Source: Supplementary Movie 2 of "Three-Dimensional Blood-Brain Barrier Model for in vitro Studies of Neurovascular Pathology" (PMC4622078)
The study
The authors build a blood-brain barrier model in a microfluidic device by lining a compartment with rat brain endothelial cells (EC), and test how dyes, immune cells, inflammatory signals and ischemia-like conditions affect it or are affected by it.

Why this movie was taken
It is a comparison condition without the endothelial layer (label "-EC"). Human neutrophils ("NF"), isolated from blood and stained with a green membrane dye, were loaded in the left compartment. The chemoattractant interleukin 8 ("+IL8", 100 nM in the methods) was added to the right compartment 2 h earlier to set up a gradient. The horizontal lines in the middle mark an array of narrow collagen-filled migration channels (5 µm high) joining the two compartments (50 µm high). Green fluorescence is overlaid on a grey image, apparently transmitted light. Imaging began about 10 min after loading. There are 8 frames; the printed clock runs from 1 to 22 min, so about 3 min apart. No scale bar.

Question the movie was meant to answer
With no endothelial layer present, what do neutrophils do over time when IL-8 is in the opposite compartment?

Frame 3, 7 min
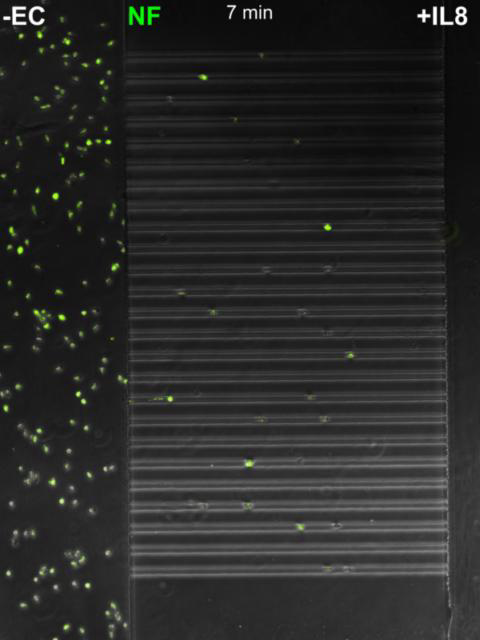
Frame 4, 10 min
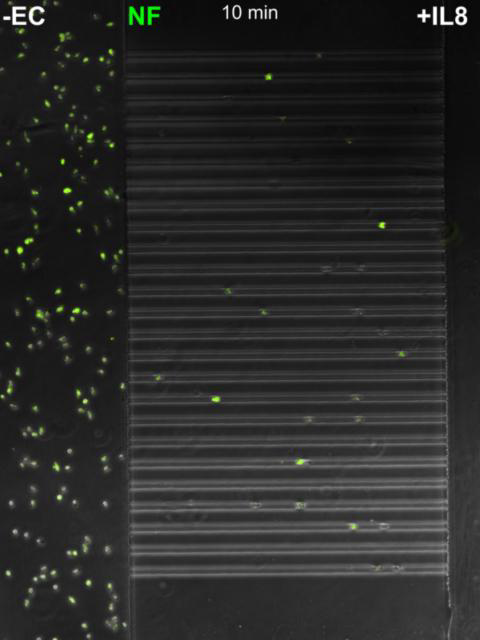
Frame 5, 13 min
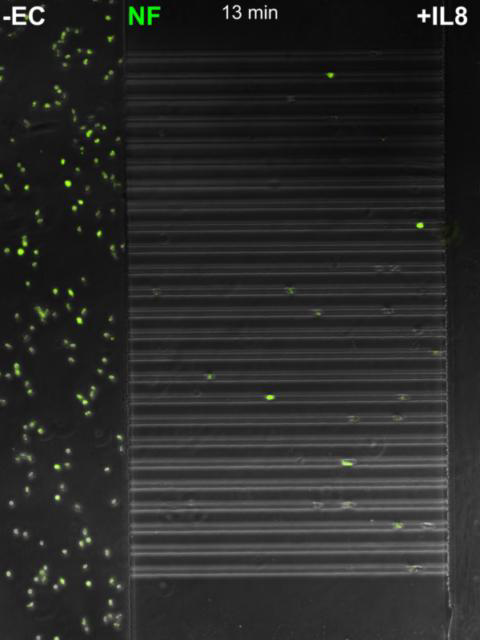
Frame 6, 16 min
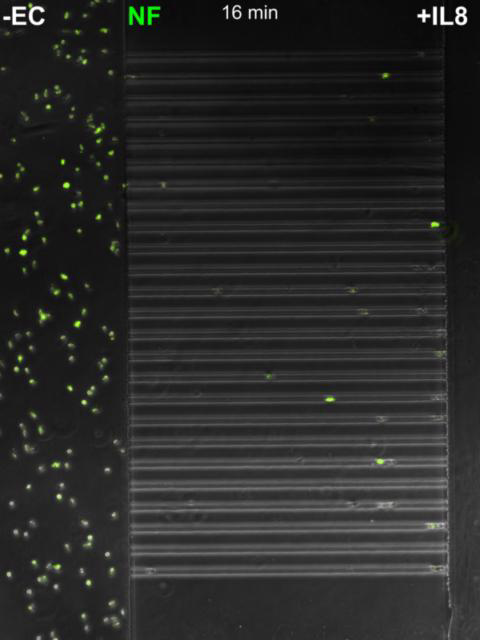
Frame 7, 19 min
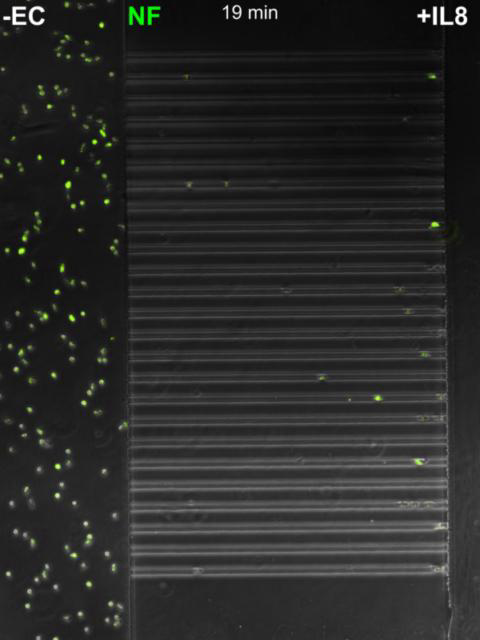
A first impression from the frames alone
A labelled fragment trails a neutrophil, falls behind, yet still moves toward IL-8. The frames show this cell trailing beaded, dye-labelled strands at 7 min and looking compact at 10 min. At 19 min a discrete labelled spot lies behind what appears to be the same cell. By 22 min the gap between cell and spot has roughly doubled, but the spot has itself moved about 5% of the channel toward IL-8. Passive shed membrane should stay put, and a short rigid tether should keep pace. Remaining readings are an elastic tether being paid out, a small motile cytoplast, uptake by a hard-to-see unlabelled cell, or a different speck. Shedding of trails and membrane bodies by migrating leukocytes is known; a fragment that appears to move on its own in confinement would be more unusual.

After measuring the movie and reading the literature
Specks trail neutrophils; independent movement is not shown
Behind one migrating human neutrophil, a tiny speck is seen about 5% of the channel nearer the attractant three minutes later, but similar specks come and go in this movie, so it may be a stretched tail, two different bits or loose debris rather than a fragment moving by itself.

Whether one speck moved, or two specks were each seen once, cannot be tested here: there are two frames, 3 min apart, and no tether, DNA or actin label. The claim rests on 1 event.

What is seen: a membrane-labelled human neutrophil squeezes into a collagen channel as a dumbbell, has a beaded tail at 7 min, and looks compact at 10-16 min. At 19 min a speck about 2 pixels wide lies 28 px behind its centre. At 22 min a similar speck lies about 64 px behind and 15.9 px (5.0% of the channel) nearer IL-8. Stage movement is 0.2 px or less, and a pasted copy at quarter strength is always recovered. The first reader's geometry is right.

Several measurements weaken the story. The speck also crosses from one wall to the other and changes brightness. Fainter specks lie in the same channel, one appearing where nothing was 3 min before. No continuous trail links the early tail to the later specks. Secure specks occur in only 2 of 20 occupied channels: 2 of 6 with bright cells, 0 of 14 others (p about 0.08). All 6 sightings lie behind cells, but so does 53% of the empty channel length.

The second channel is the best comparison. A speck 36 px behind a bright cell at 7 min is gone at 10 min, when one is seen 70 px further on. A later speck stays put to within 0.2 px at 19-22 min while its cell leaves. The static speck behaves as shed material should; the earlier ones recoil or are replaced.

My reading, an inference, is that this cell's rear is drawn into thin strands, and the speck is a bead on a tether too thin to see (35%) or two shed pieces (27%). A loose particle or dye aggregate (25%) remains a serious rival. A hidden carrier cell is unlikely. No tether is detected, which is weak evidence because neutrophil tethers are about 200 nm wide. Independent crawling (6%) has no positive support. Movie 4 shows a beaded strand behind a channel neutrophil in 1 of 9 frames. Movies 1 and 3 show no neutrophils in the channels in the frames inspected.

The text searched mentions no fragments or tails. Figs 1 and 2 contain no image of this condition; Fig. S4 was unavailable. Detached uropods left as neutrophil trails are already described (PMC7806483). Only the setting, and one unproven forward step, would be new.

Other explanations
1. Two separate cell-derived pieces, the first lost from view (27%). For: specks turn over in both channels; opposite walls; brightness differs (integral 496 against 350). Against: exactly one bright speck per frame; in frame 7 nothing is at 365 although the cell rear (373) had passed it, so a second piece must have come from an unseen tail.
2. Free particle, dye aggregate, debris or platelet, moved passively or by diffusion (25%). For: neutral colour; the faint speck at 275 appears where nothing was 3 min earlier; sideways shift; weak association with bright cells. Against: collagen-filled channel; the y-462 speck moved 0.2 px over the same interval, which argues against array-wide flow but not flow within this channel.
3. Small motile cytoplast (6%). For: displacement up-gradient without a visible link. Against: about 2 px across, no resolvable shape change, one step only, and the one speck followed in y 462 at frames 7-8 is static.
4. Carried by a weak or unlabelled whole cell (4%). Against: surrounding texture is 2.3 and 1.9 (background 1.0-2.3); weak cells give 7.6-7.9 and an unlabelled cell 10.7.
5. Other, including codec residue (3%). Stage drift and repeated frames are excluded.

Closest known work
Nearest: PMC7806483 (passages opened). Stimulated neutrophils in a fibronectin-coated chemotaxis chamber elongate uropods that detach and are left as trails. Same: tail stretching and pieces behind the cell. Left as new: only the setting (5 um collagen channel, IL-8) and one unproven forward step.
PMC8230032 (passages opened): tethers about 200 nm wide, up to about 20 um, that retract or break and leave pieces. Same mechanism as the preferred reading; there pulled by blood flow.
PMC10431918 (passages opened): extravasating mouse neutrophils elongate with delayed uropod detachment; it cites Hyun 2012, not opened.
PMC4552846 (passages opened): anucleate halves of cut human leukocytes bleb while nucleate halves migrate; made by microsurgery.
PMC13419584 (preprint, passages opened): motile anuclear neutrophils in lung capillaries; whole cell bodies, not 2 px specks.
PMC11473597 (search listing only): migrasomes on retraction fibres.

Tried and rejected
Stage drift and repeated frames: excluded. Hidden carrier cell: no texture around the specks, while the same measure finds weak and unlabelled cells. Visible tether: not found, while the frame-3 strand is found. Association with bright cells: 2 of 6 against 0 of 14, not significant; position behind cells: 6 of 6 sightings but 53% expected and not independent. The between-channel strips were spoilt as a negative control by cell edges (36 hits against 27 in channels), so there is no clean false-positive rate and only peaks above 19 grey were kept. Compact peaks at y 526 (421-423) were checked and lie within cell outlines, so were not counted. Colour could not show dye content. Micrometres were not used for Movie 2: it has no scale bar, and Movie 1's bar does not fit easily with the paper's speed.

